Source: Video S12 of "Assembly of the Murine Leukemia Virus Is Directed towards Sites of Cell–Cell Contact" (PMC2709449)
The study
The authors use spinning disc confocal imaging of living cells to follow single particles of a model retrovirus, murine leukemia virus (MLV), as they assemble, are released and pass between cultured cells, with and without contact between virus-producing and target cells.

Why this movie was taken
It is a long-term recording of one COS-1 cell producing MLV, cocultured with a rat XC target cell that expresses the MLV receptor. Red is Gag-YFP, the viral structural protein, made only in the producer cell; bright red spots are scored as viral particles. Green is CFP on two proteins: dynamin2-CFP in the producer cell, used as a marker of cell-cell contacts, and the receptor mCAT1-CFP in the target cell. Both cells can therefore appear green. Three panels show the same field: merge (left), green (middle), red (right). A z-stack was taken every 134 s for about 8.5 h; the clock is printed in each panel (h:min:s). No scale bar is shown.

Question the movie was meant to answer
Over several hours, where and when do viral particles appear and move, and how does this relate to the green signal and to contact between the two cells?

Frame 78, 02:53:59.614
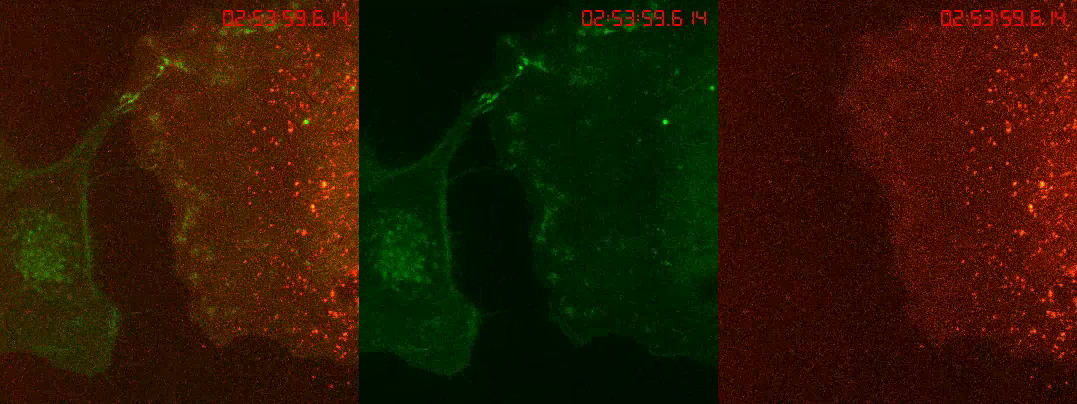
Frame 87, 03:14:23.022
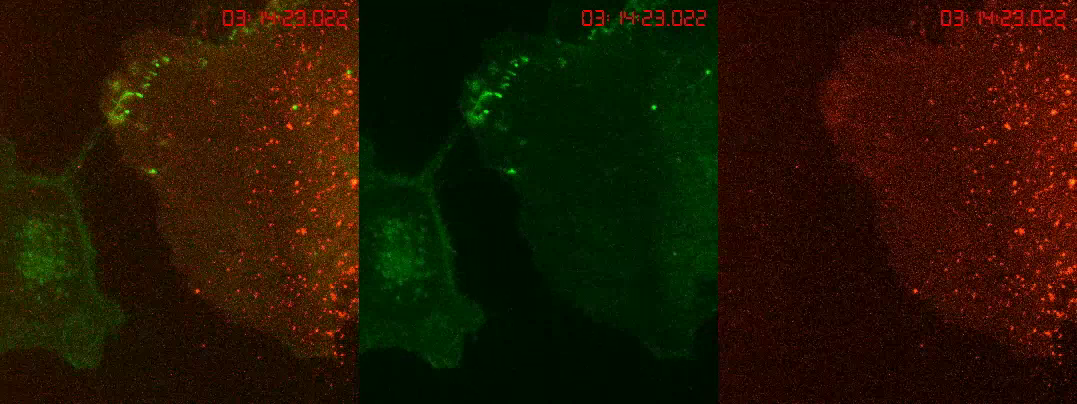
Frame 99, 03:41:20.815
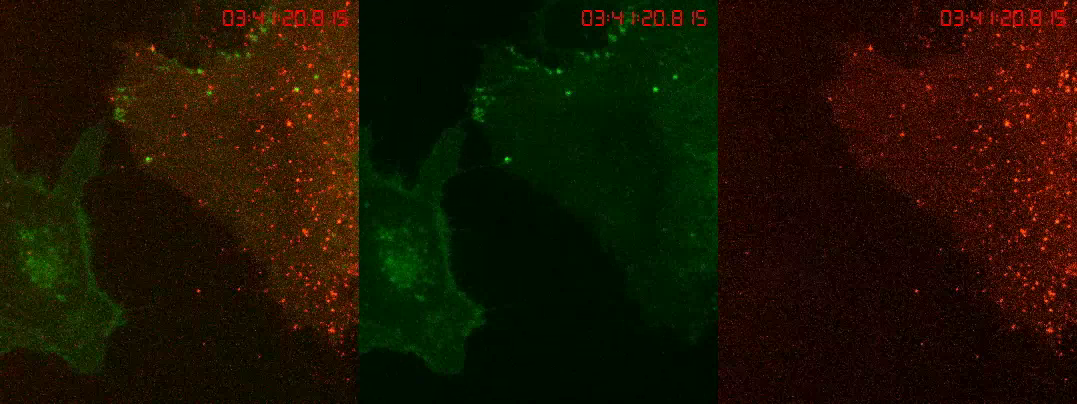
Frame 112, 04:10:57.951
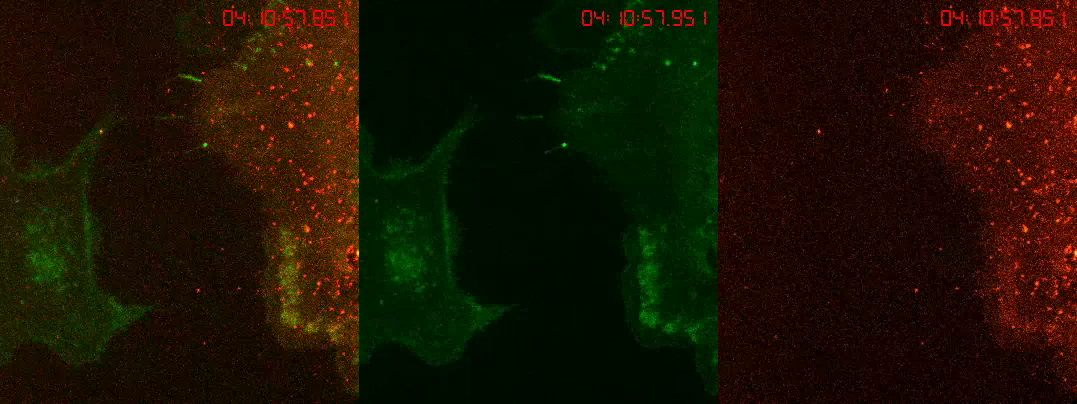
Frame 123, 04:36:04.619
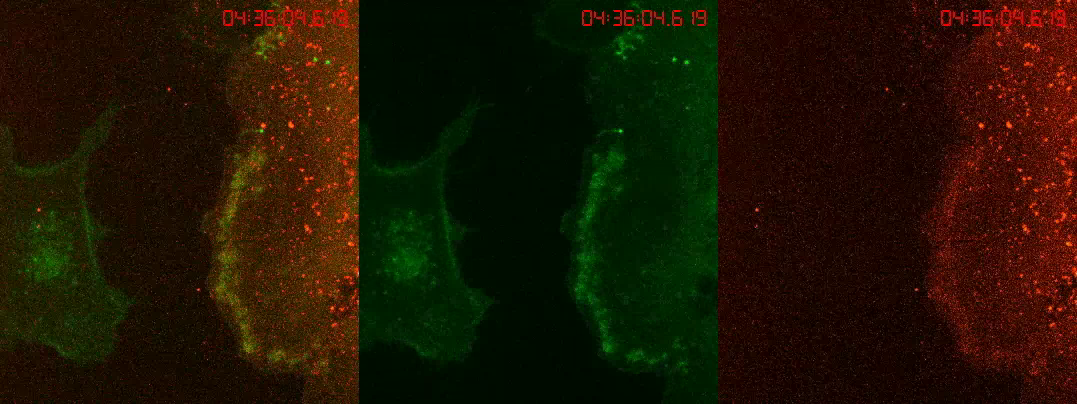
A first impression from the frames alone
A bright Gag punctum inside the producer's outline appears to hold the same place on the substrate for almost six hours. Seen: in the close-ups a Gag punctum sits at nearly the same field position from about 02:38 to the end. The crescent beside it holds its place from about 04:10. Meanwhile the producer's margin advances and retracts past this level several times and the lamella is rebuilt around them. Inference: cytosolic endosomes, or particles on the flowing dorsal surface, should not stay registered to the glass for hours. These are more likely particles or budding clusters held between the ventral membrane and the substrate, or in a stable adhesion. The notes called such puncta 'deep' and left intracellular Gag open; fixed position argues that at least some are extracellular or ventral. The crescent also looks brighter and more compact later, as if particles accumulate there.

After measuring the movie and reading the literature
Long-lived virus spots keep their place on glass
Two named virus-protein spots keep their place relative to the dish for hours; when the cell edge drew back over 24 other long-lived spots, 12 stayed put, so some spots sit at or under the cell's lower surface, but many younger spots vanished and the two named ones were never uncovered.

What cannot be tested comes first: the movie merges z, so height is unknown, and the cell edge never uncovers the two named objects.

The observation holds, with corrections. The bright punctum forms when two puncta converge at frames 45-60, settles by about frame 100, and probably gains a neighbour near frames 203-213. The crescent takes shape only at frames 144-153. Neither is exceptional: 379 tracks last at least 30 frames, although these hold just 49% of in-cell detections. The rest are shorter-lived or moving. The fixed spots share a slow drift with the few off-cell particles available (118 tracks inside, 6 outside at frames 76-100), so their motion is mostly stage drift.

The critical test is what happens when the edge retracts. Among 24 spots at least 30 frames old, 12 remained after being uncovered (50%), like near-edge spots that stayed covered (49%). Retraction did not measurably remove these old spots. Younger ones behave differently: of 90 at least 10 frames old, 26 remained (29%), against 52% of controls. A looser count gave only 6 of 87, against 66% of interior controls, although most of those tracks had ended before exposure. Separately, 24 of 379 tracks keep their place both inside and outside the outline, to a median 0.8 px, but that set is selected for survival.

I conclude that a long-lived subset in this one cell is probably ventral: buds or released particles held at the glass. Many other puncta are not left behind. The named objects probably belong to the fixed subset, but intracellular Gag or an adhesion-bound site remains possible.

The crescent brightens 2.0-2.6 fold with a persistent green rod in place; 24 reference tracks do not brighten in the median. Yet red had risen 1.69 fold before green was strong, and the bright punctum brightens 1.6 fold without green. So coincidence is seen, cause is untested.

Other movies do not decide: 0 of 3 independent movies were suitable.

The source paper shows MLV forming low in the cell and rising (Fig. 2C), membrane-associated COS-1 puncta (Fig. S1) and uses this recording only for contact waves (Fig. 12). Fig. 10 shows Env at anchored target membranes. The nearest opened paper, PMC2766258, already reports particles on the coverslip after retraction and virions confined beneath cells. What is left is a long MLV example and one crescent. Its main use is as a caution against counting fixed 'deep' puncta as intracellular.

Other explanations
1) Intracellular Gag (MLV intracellular assembly, PMC1434767, abstract only): does not explain the 12 of 24 left in place, but can explain spots that vanish at retraction and cannot be excluded for the named objects. 20%.
2) Ventral adhesion or retraction-fibre anchoring, with particles still cell-attached: not separable here from free trapped particles; fits spots that are lost as well as those kept.
3) Dorsal particles: expected to flow rearward; unlikely for the fixed spots (about 10%), possible for the short-lived half of detections.
4) Exchange through one site: partly true for the bright punctum, which forms by convergence and gains more.
5) Display gain, drift, bleed-through: drift is real but common; gain and bleed-through too small to explain the crescent.
6) Crescent rod from the target, a neighbour or the producer itself: open, both green proteins are CFP.

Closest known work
Nearest: PMC2766258 (opened, keyword passages): HIV-1 Gag.eGFP in HeLa; released particles adhere to the coverslip after cell retraction and virions are constricted between cell and glass. Same phenomenon; different virus and cell. Left as new: hours-long MLV tracks in one COS-1 cell, a count of spots kept after uncovering, and one crescent at a green rod.
PMC3386619 (opened, keyword passages): review saying many new virions are trapped between membrane and glass.
PMC2709449 (source, opened): MLV forming at the glass interface; contact-directed assembly; ring-shaped Gag clumps for HIV-1.
PMC1434767 (not opened, abstract): intracellular MLV assembly.
PMC13517206 (not opened, abstract): HIV-1 on ventral membrane.

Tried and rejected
Rejected: global brightening and bleed-through, saturation (at most 0.08% of red pixels), chance linking. Withdrawn from my first draft: 'nearly the whole population' is fixed (only 49% of detections), and the 24 crossing tracks as sufficient proof, since they are selected for survival and the unselected counts are mixed. Cross-movie counts in a check were contaminated by clock and border marks and replaced by a check. A check centroid residuals are unreliable early for the bright punctum; a check is used.

